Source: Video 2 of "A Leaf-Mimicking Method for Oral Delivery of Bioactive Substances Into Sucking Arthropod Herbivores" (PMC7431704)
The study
The authors test a flat feeding device intended to give liquids orally to spider mites and aphids. A fine nylon mesh on a plastic surface holds the liquid in its pores and is covered with stretched Parafilm, which the animals can pierce with their stylets.

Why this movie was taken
It belongs to the tests of how long feeding takes. About 50 adult female two-spotted spider mites (Tetranychus urticae) are on the device, which contains 1% (w/v) Brilliant Blue FCF. This food dye colours the liquid in the mesh (blue background) and serves as a tracer for liquid taken into the digestive tract. Single panel, 1.5 h of recording, shown at 64× speed. No clock or scale bar is visible in the frames supplied.

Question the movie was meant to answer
Do the mites take up the liquid through the membrane, and over what time?

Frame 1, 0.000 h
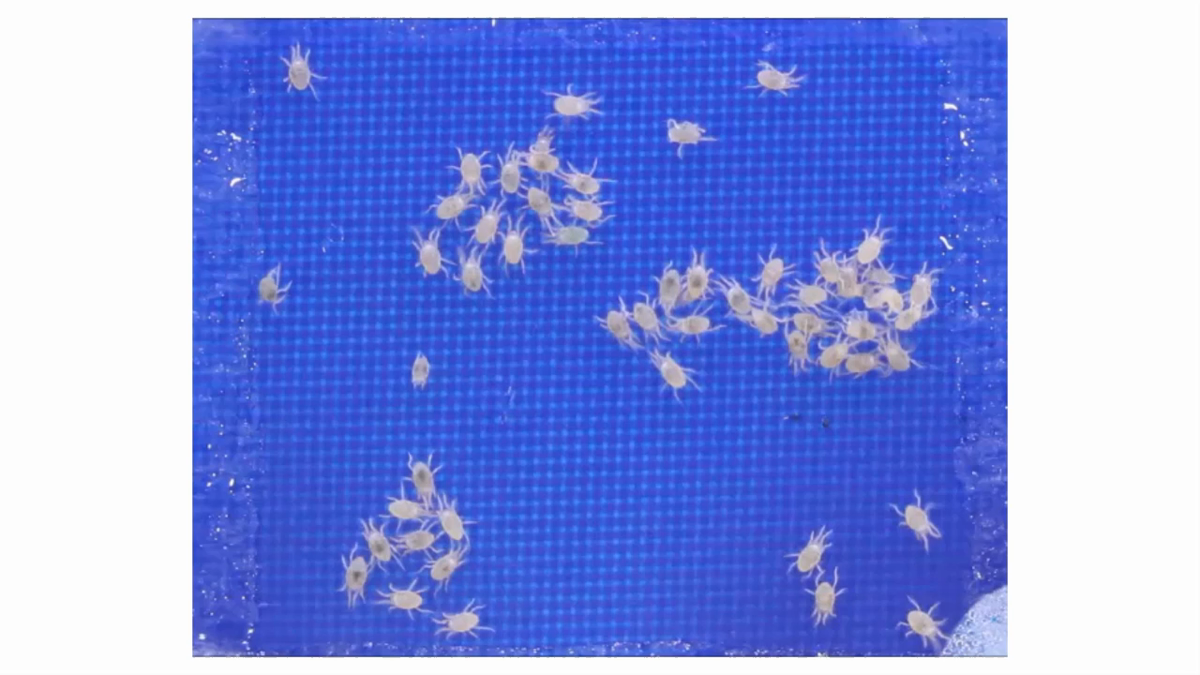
The system is a group of about 50 adult female two-spotted spider mites standing on an artificial leaf. On a real leaf, a female slips her long, retractable stylet between epidermal cells or through a stoma (PMC4961969), and a muscular pharyngeal pump draws mesophyll contents through the oesophagus into the midgut and its side pouches, the caeca. Here stretched Parafilm stands in for the epidermis and the mesh pores for the fluid-filled cells beneath. The dye tests whether the mites pierce and pump: because the cuticle is translucent, swallowed liquid should show through the back, first in the midgut and caeca.

At the start nearly all the mites have little or no dye inside. Their bodies are pale, and several carry only small dark patches, probably residues of earlier leaf meals or waste in the gut. The general pallor would fit guts emptied by starvation, though no such treatment is stated. One female at the edge of the upper group already has a faint dye-like tint, so she may have begun feeding before this frame, although dye showing through a translucent body could look similar. The mites sit in loose groups with a few alone, perhaps from mutual attraction or simply how they were placed. A still frame cannot show whether they are walking, resting or probing.

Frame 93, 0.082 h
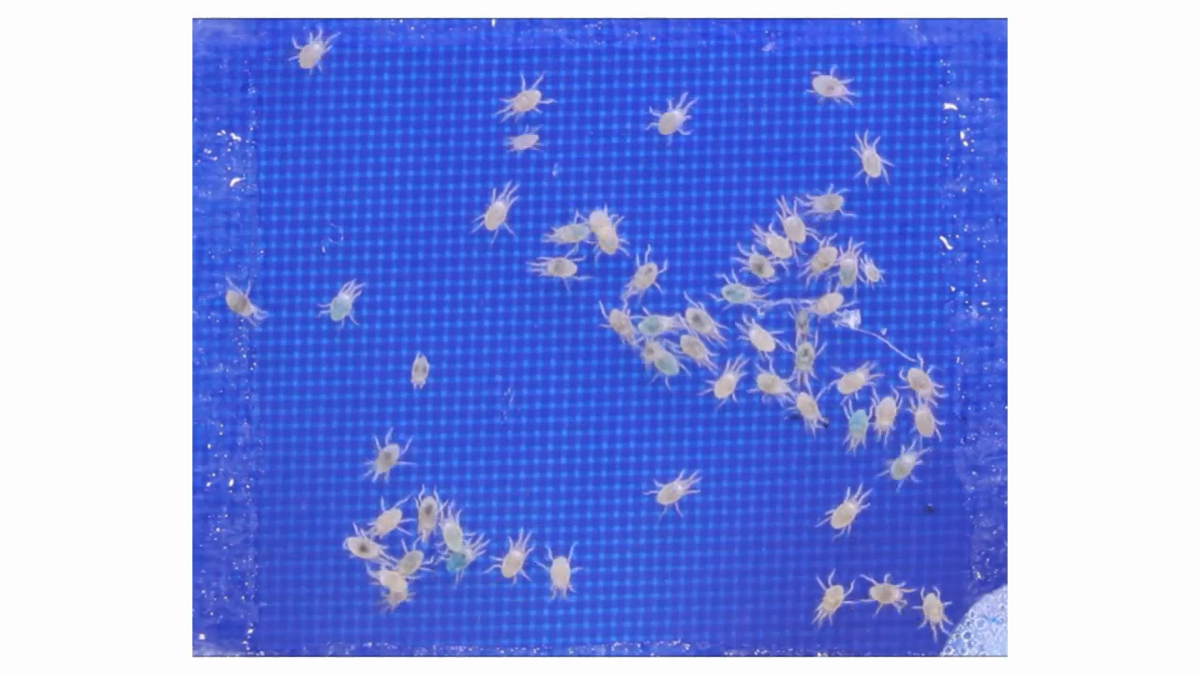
Some females have begun to swallow the liquid within the first five minutes: roughly six to ten now carry dye inside, while most remain pale on the same mesh. That contrast argues against simple show-through of the background, and makes early feeding more likely for the female that was tinted at the start. The stylets probably pierce the Parafilm and the pharyngeal pump fills the midgut and caeca, which would explain tint across much of the body.

One female at the lower edge of the middle group stays almost in place and turns from pale to tinted between about 1.7 and 2.5 minutes, deepening afterwards. This fits settled feeding, although the stylets cannot be seen. Many pale mites keep walking and the upper group largely breaks up, so feeding starts asynchronously. One small mite never moves or colours; its condition is unclear.

Gut emptying has also begun. A pale female with a dark gut patch stands near the side margin from about 4.2 to 4.5 minutes, and by 4.7 minutes a dark pellet lies at her spot, while the mite beside it has no such patch. She probably defecated: in this species, digestive cells loaded with dark waste leave as faecal pellets (PMC6142783).

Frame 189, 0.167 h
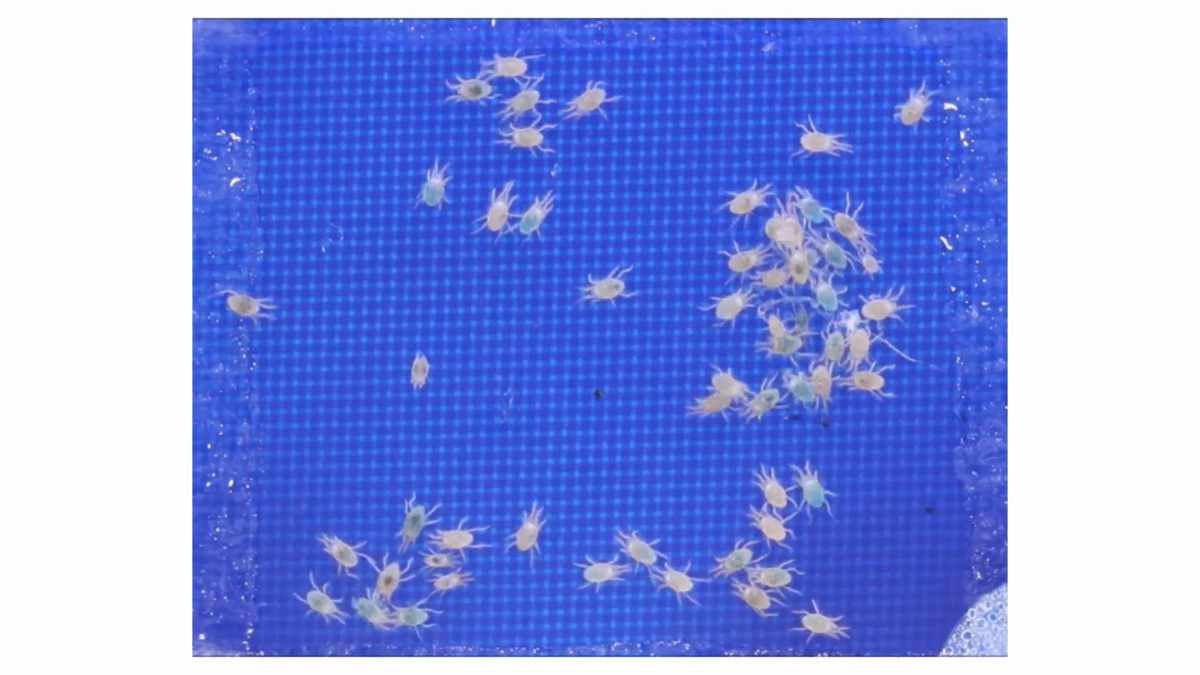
Feeding spreads through the group: roughly thirteen to fifteen females now hold visible dye, nearly double the number five minutes ago, though many remain pale. A lone female below the main group stays in place and goes from pale to tinted between about 5.8 and 6.6 minutes, so swallowed liquid can become visible within a minute.

Stillness alone does not show feeding. In a stationary pair in the upper part of the arena, one mite tints by about 9 minutes while its neighbour stays pale, perhaps still probing or merely resting. Several tinted mites later walk about, still coloured, which suggests bouts of drinking with the dye retained in the gut.

A second dark pellet appears between about 8.7 and 8.9 minutes, exactly where a mite with a dark gut patch had been standing, as a mite without such a patch walks off. Like the first, it is probably faeces, supporting the earlier reading of such patches as old meal residue or waste, though the instant of expulsion falls between frames.

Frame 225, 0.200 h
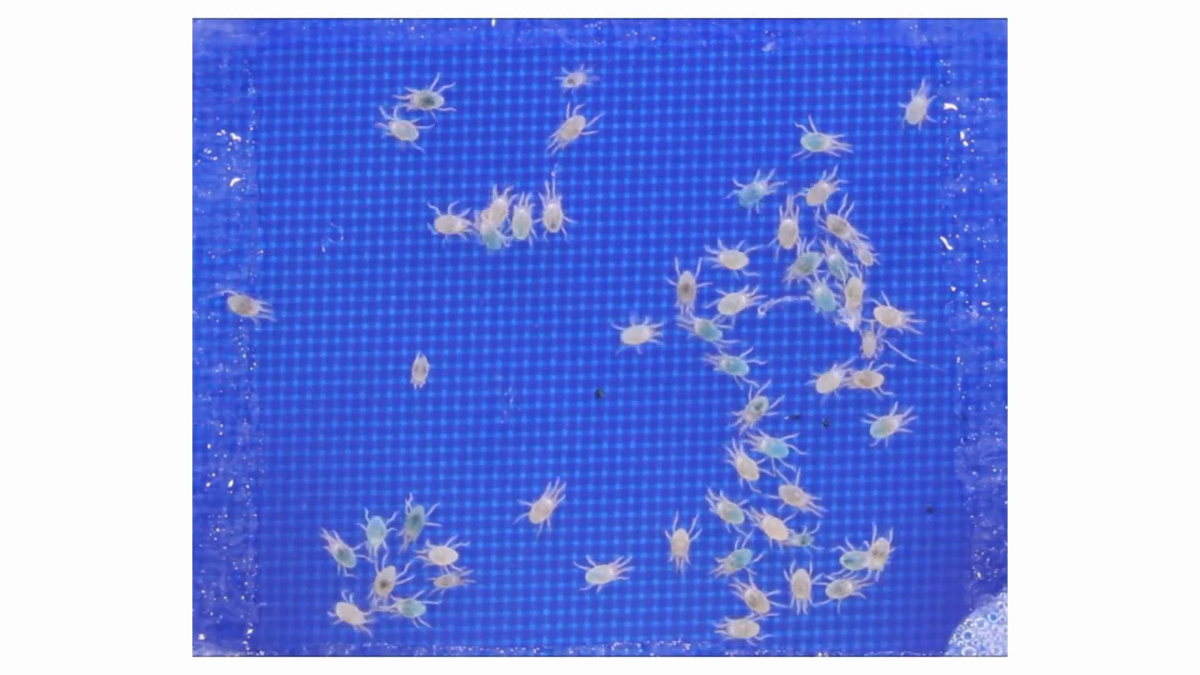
The females go on drinking, but the spread of feeding slows: perhaps 15 to 20 now hold visible dye, little more than two minutes ago. The clearest new uptake is in a female near the top of the arena. She keeps the same place and posture, is still pale at about 11.0 minutes and is tinted by 11.3, then stays so. Swallowed dye can therefore show within about 20 seconds, probably because pumping fills a large midgut just beneath the translucent back. Liquid must have entered her mouth before then, so piercing probably began earlier.

The dense middle group loosens into a chain reaching the lower one as mites walk outward. One pale female in that chain holds her position throughout without colouring, again separating stillness from intake. A strikingly small tinted mite walks through the lower group late on, keeping its colour. It could be a male or immature, so size alone is no bar to feeding, but its identity is uncertain.

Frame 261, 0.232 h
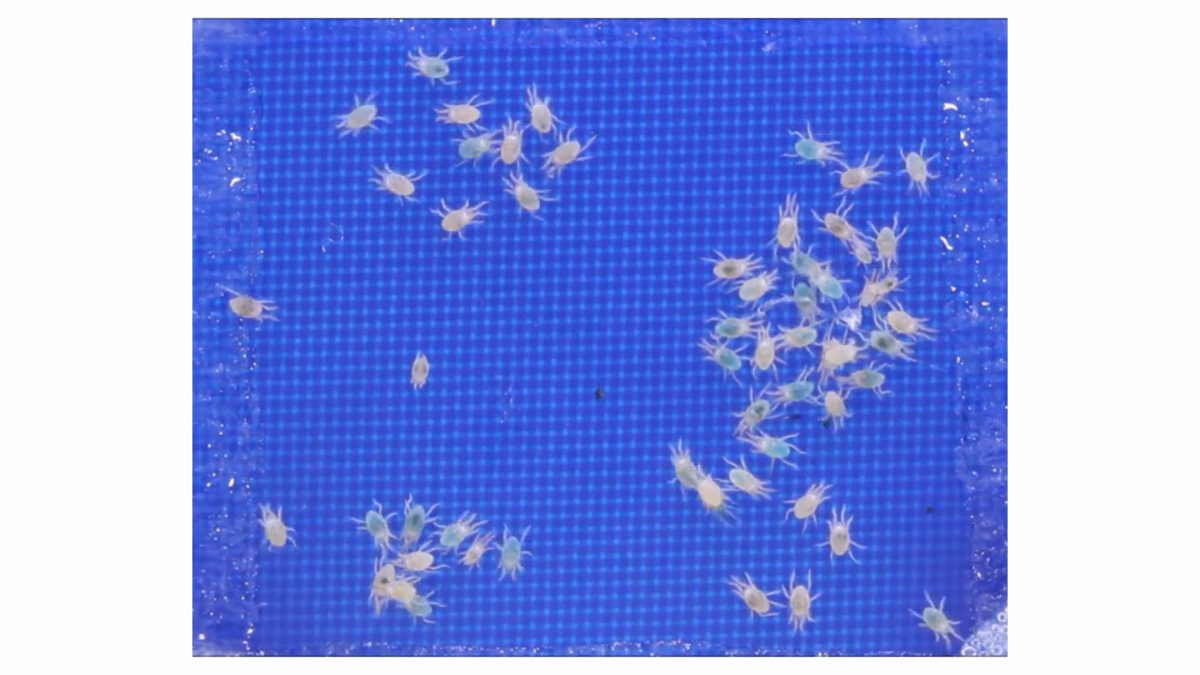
The mites keep drinking, with about 20 now tinted, though the gain is slow and several are borderline. The clearest new feeder is a female on the lower side of the main group: she keeps the same spot and heading, begins to colour between about 12.0 and 12.3 minutes and deepens by 12.6, again consistent with rapid midgut filling. Two strongly tinted females in the chain stay put for the whole interval, which fits sustained feeding or a rest after it.

Others walk. The lower chain largely empties while the main group fills in, and coloured mites cross open mesh without paling, so ingested dye stays in the gut.

The small tinted mite seen earlier, or one like it, stays beneath the rear of a pale female and shifts with her. Spider mite males mate from beneath and behind, so this is probably a male mating or attempting to, though genital contact cannot be seen.

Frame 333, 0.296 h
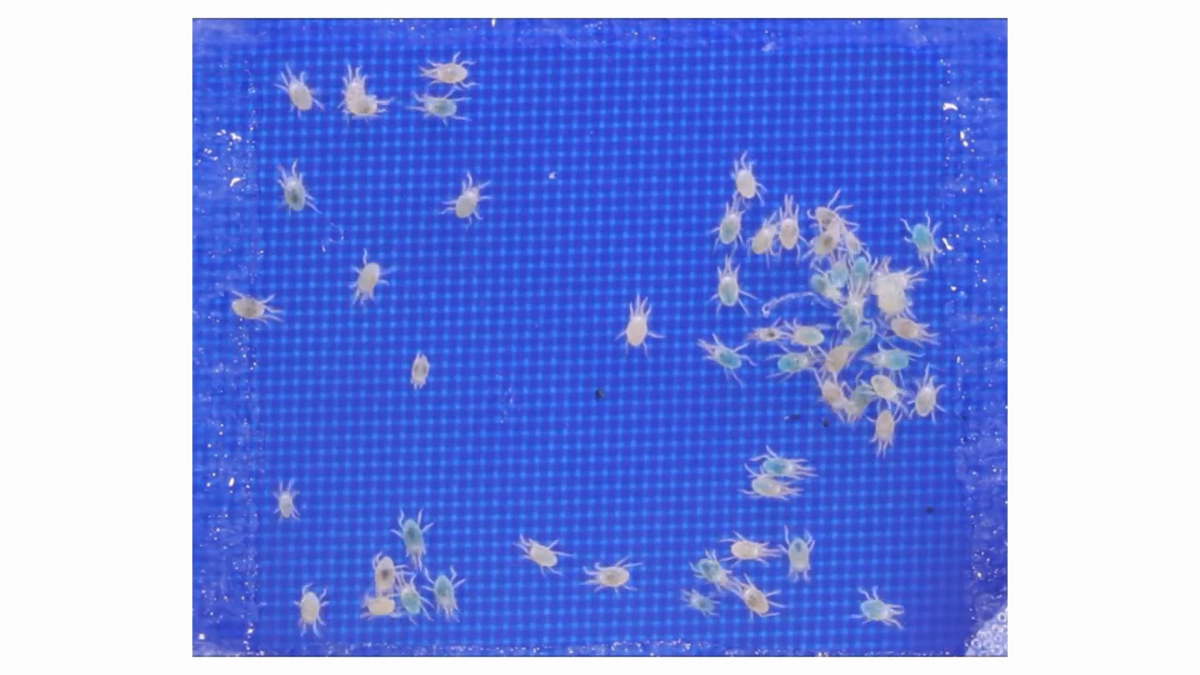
Dye intake shows little net gain over these four minutes: about 20 mites remain tinted, and most changes are in position. One tinted female on the side of the main group facing open mesh keeps her place and heading throughout, as would suit a long feeding bout or a rest with a filled midgut. Another, just below the group, holds still until about 17.1 minutes and then leaves. By contrast, a lone pale female stays on open mesh from about 15.8 minutes without colouring, so she is resting, probing or swallowing too little to show.

Two tinted mites now stand among the upper group, but walkers could have brought the dye there, so they are not secure new feeders.

The small tinted mite stays at the pale female's rear until about 15.2 minutes. By 15.8 minutes the pair has parted, and a small tinted mite, probably the same one, walks alone. A pairing of minutes followed by departure strengthens the mating reading, without proving sperm transfer.

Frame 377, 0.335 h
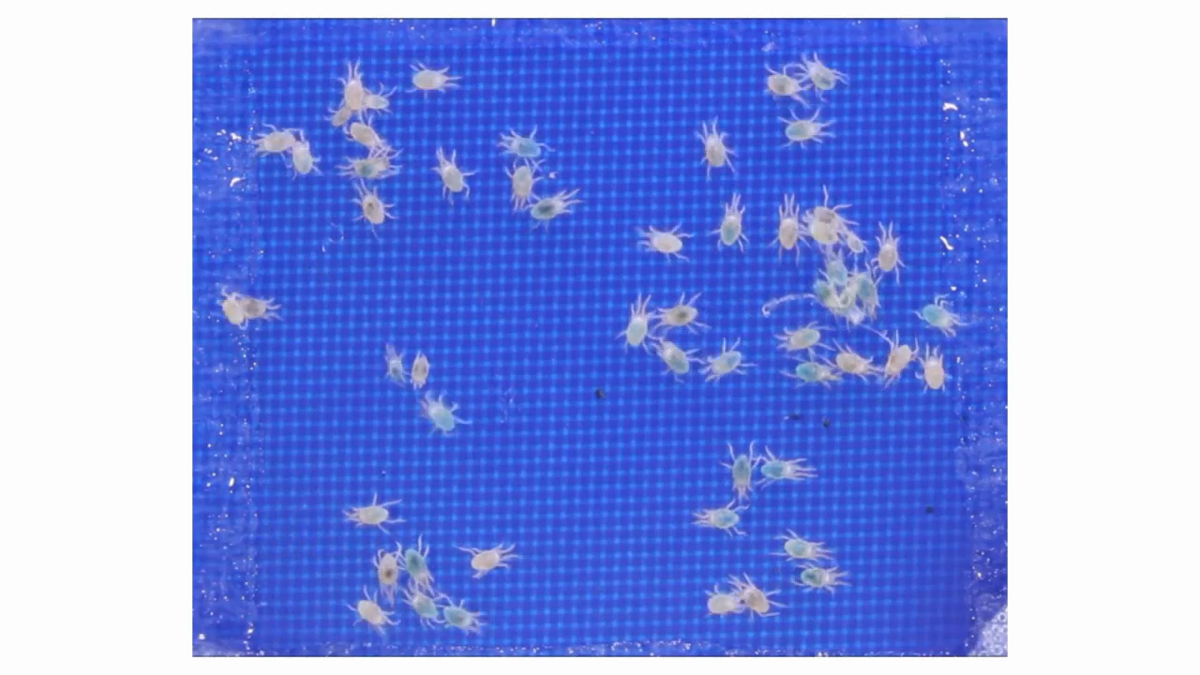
Feeding gains a little ground: about 25 mites now hold visible dye, though pale tints make the count approximate. The lone female that had stayed pale on open mesh since about 15.8 minutes begins to colour between roughly 18.9 and 20.1 minutes without leaving her place. That gap of more than three minutes suggests she was resting, probing or drinking slowly before enough dye reached the midgut to show. A second pale female, settled beside a tinted one in the lower chain, also keeps her spot and colours between about 19.3 and 20.1 minutes.

A strongly tinted female higher in that chain stays put throughout, while others walk out of the main group, thinning it and carrying their dye with them.

A small tinted mite, probably the presumed male, ends beside the small motionless, pale mite. In this species males guard quiescent nymphs before the final moult, but the motionless mite could equally be dead and the meeting chance.

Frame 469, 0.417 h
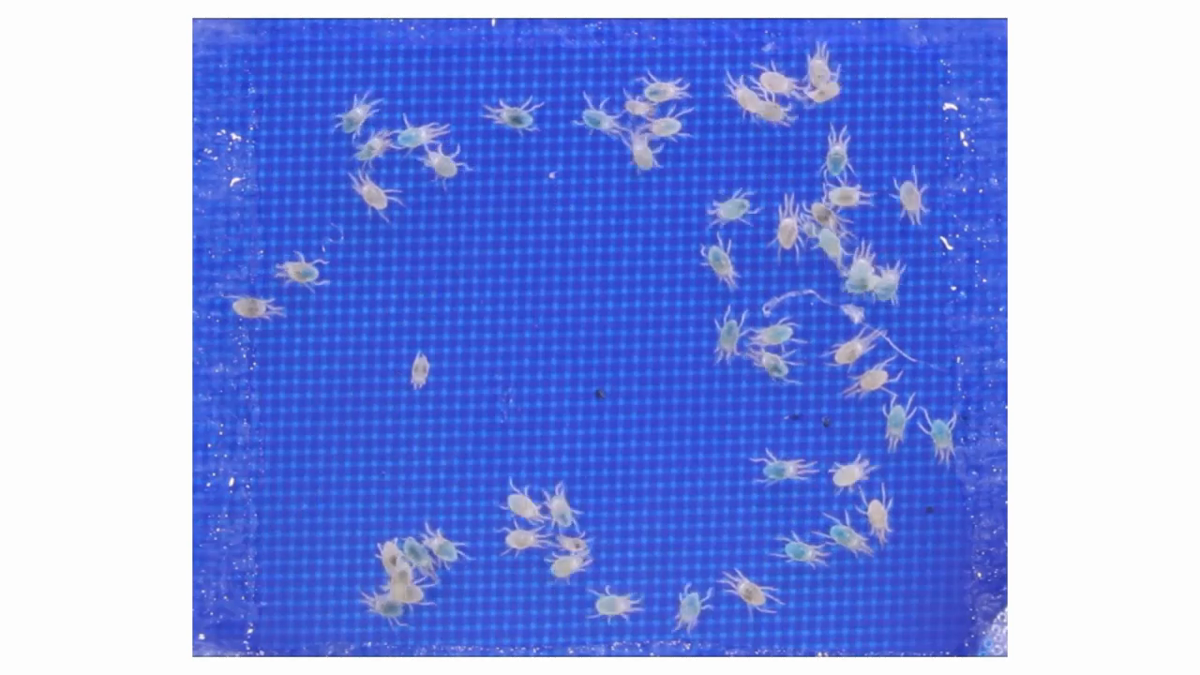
The mites keep drinking, but their number with visible dye rises little: about 25 to 28 are tinted and nearly as many remain pale. The clearest new feeder is a female settled beside an already tinted neighbour below the main group. She is pale at about 22.6 and 23.3 minutes, faintly coloured by 24.2 and clearly tinted by 25.0, as expected if her midgut is filling.

A strongly tinted female in the lower chain holds her place throughout, consistent with prolonged feeding or rest. In contrast, a pale female in the main group stays put for all five minutes, and two more below her for about three, without colouring. They may be resting, probing unsuccessfully or taking too little to show.

Many others walk, leaving the centre almost empty, perhaps by following edges or neighbours. The small tinted mite leaves the motionless one within about a minute, weakening the earlier guarding suggestion; the motionless mite remains pale.

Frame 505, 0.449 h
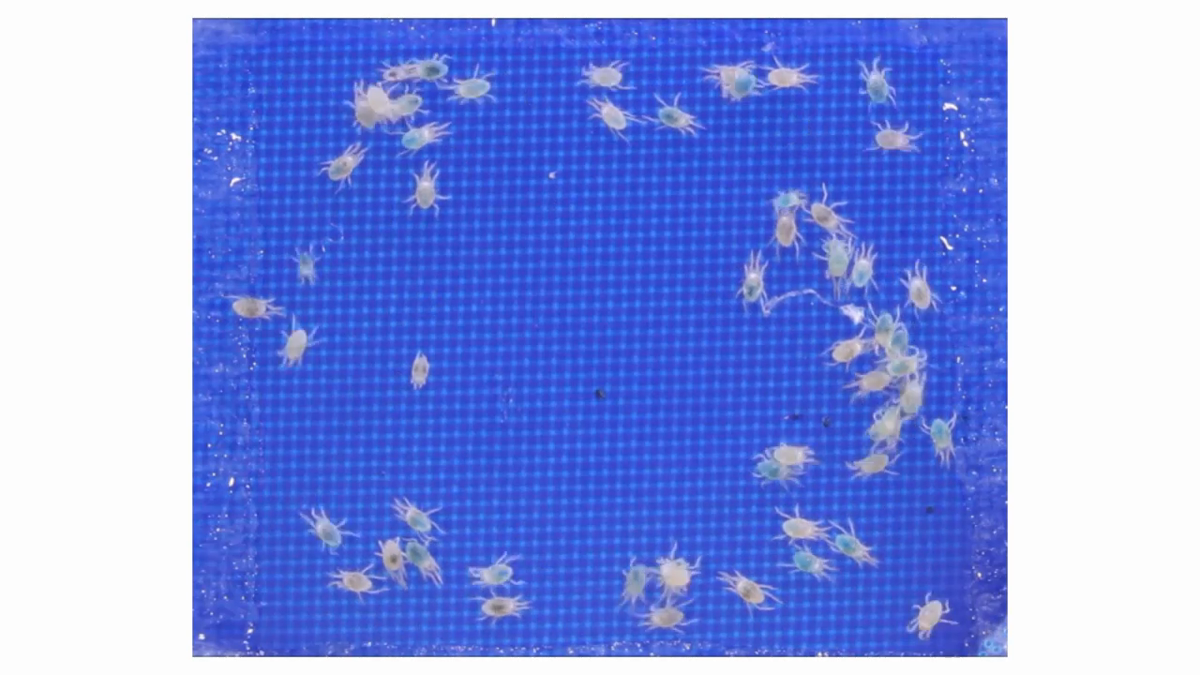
The mites add little visible uptake in these two minutes. About 25 remain tinted, no mite turns convincingly from pale to coloured, and most of the change is walking. The group at the lower edge breaks up within about 20 seconds and many of its members appear to move along that edge, while others gather near the upper corner and in a dense side chain, perhaps following edges or neighbours.

Against this traffic, a tinted female just below the main group keeps her place and heading even when other mites crowd against or partly over her from about 26.3 minutes. Inserted stylets could hold her there, but rest would look similar. Two tinted females below her also stay put. Two pale females in the main group remain uncoloured throughout, so long stays still do not guarantee detectable swallowing.

Two small tinted mites are now visible at once, one walking alone and one touching a pale female, so my earlier sightings may not have been a single male.

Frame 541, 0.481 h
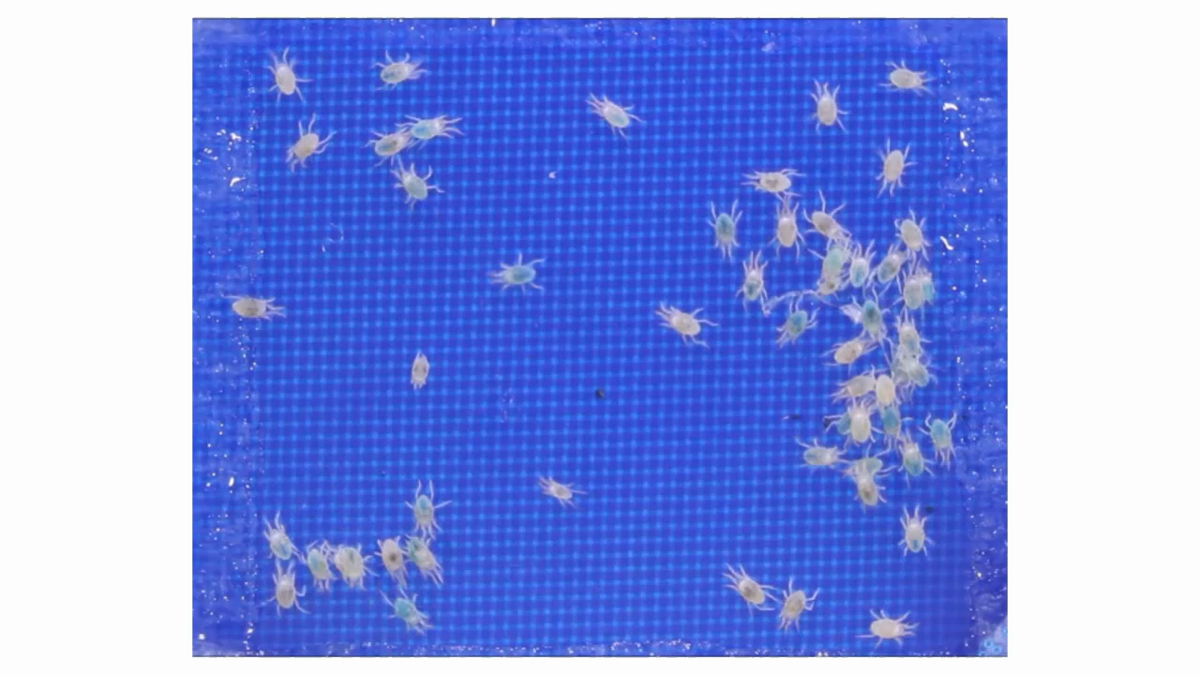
The mites take up little more visible dye in these two minutes; roughly 25 remain tinted. The best candidate for a new feeder is a female at the lower end of the side group. She stays in one spot and is pale until about 27.6 minutes, then shows a faint tint by 27.9 to 28.6 that remains when neighbours crowd over her. That fits early midgut filling, but the overlap makes it less certain than earlier cases.

Walking now concentrates the population. Mites leave the upper edge and the side group becomes denser, perhaps because they follow edges or stop on touching others. Of the two tinted females that had stayed put below it, one has left by 27.6 minutes and the other by 28.9, as if ending a feeding bout or a rest.

Several settled females, including a solitary one at the far side, remain pale. The small tinted mite touching a pale female has gone while she stays, so that contact gives no sign of prolonged pairing.

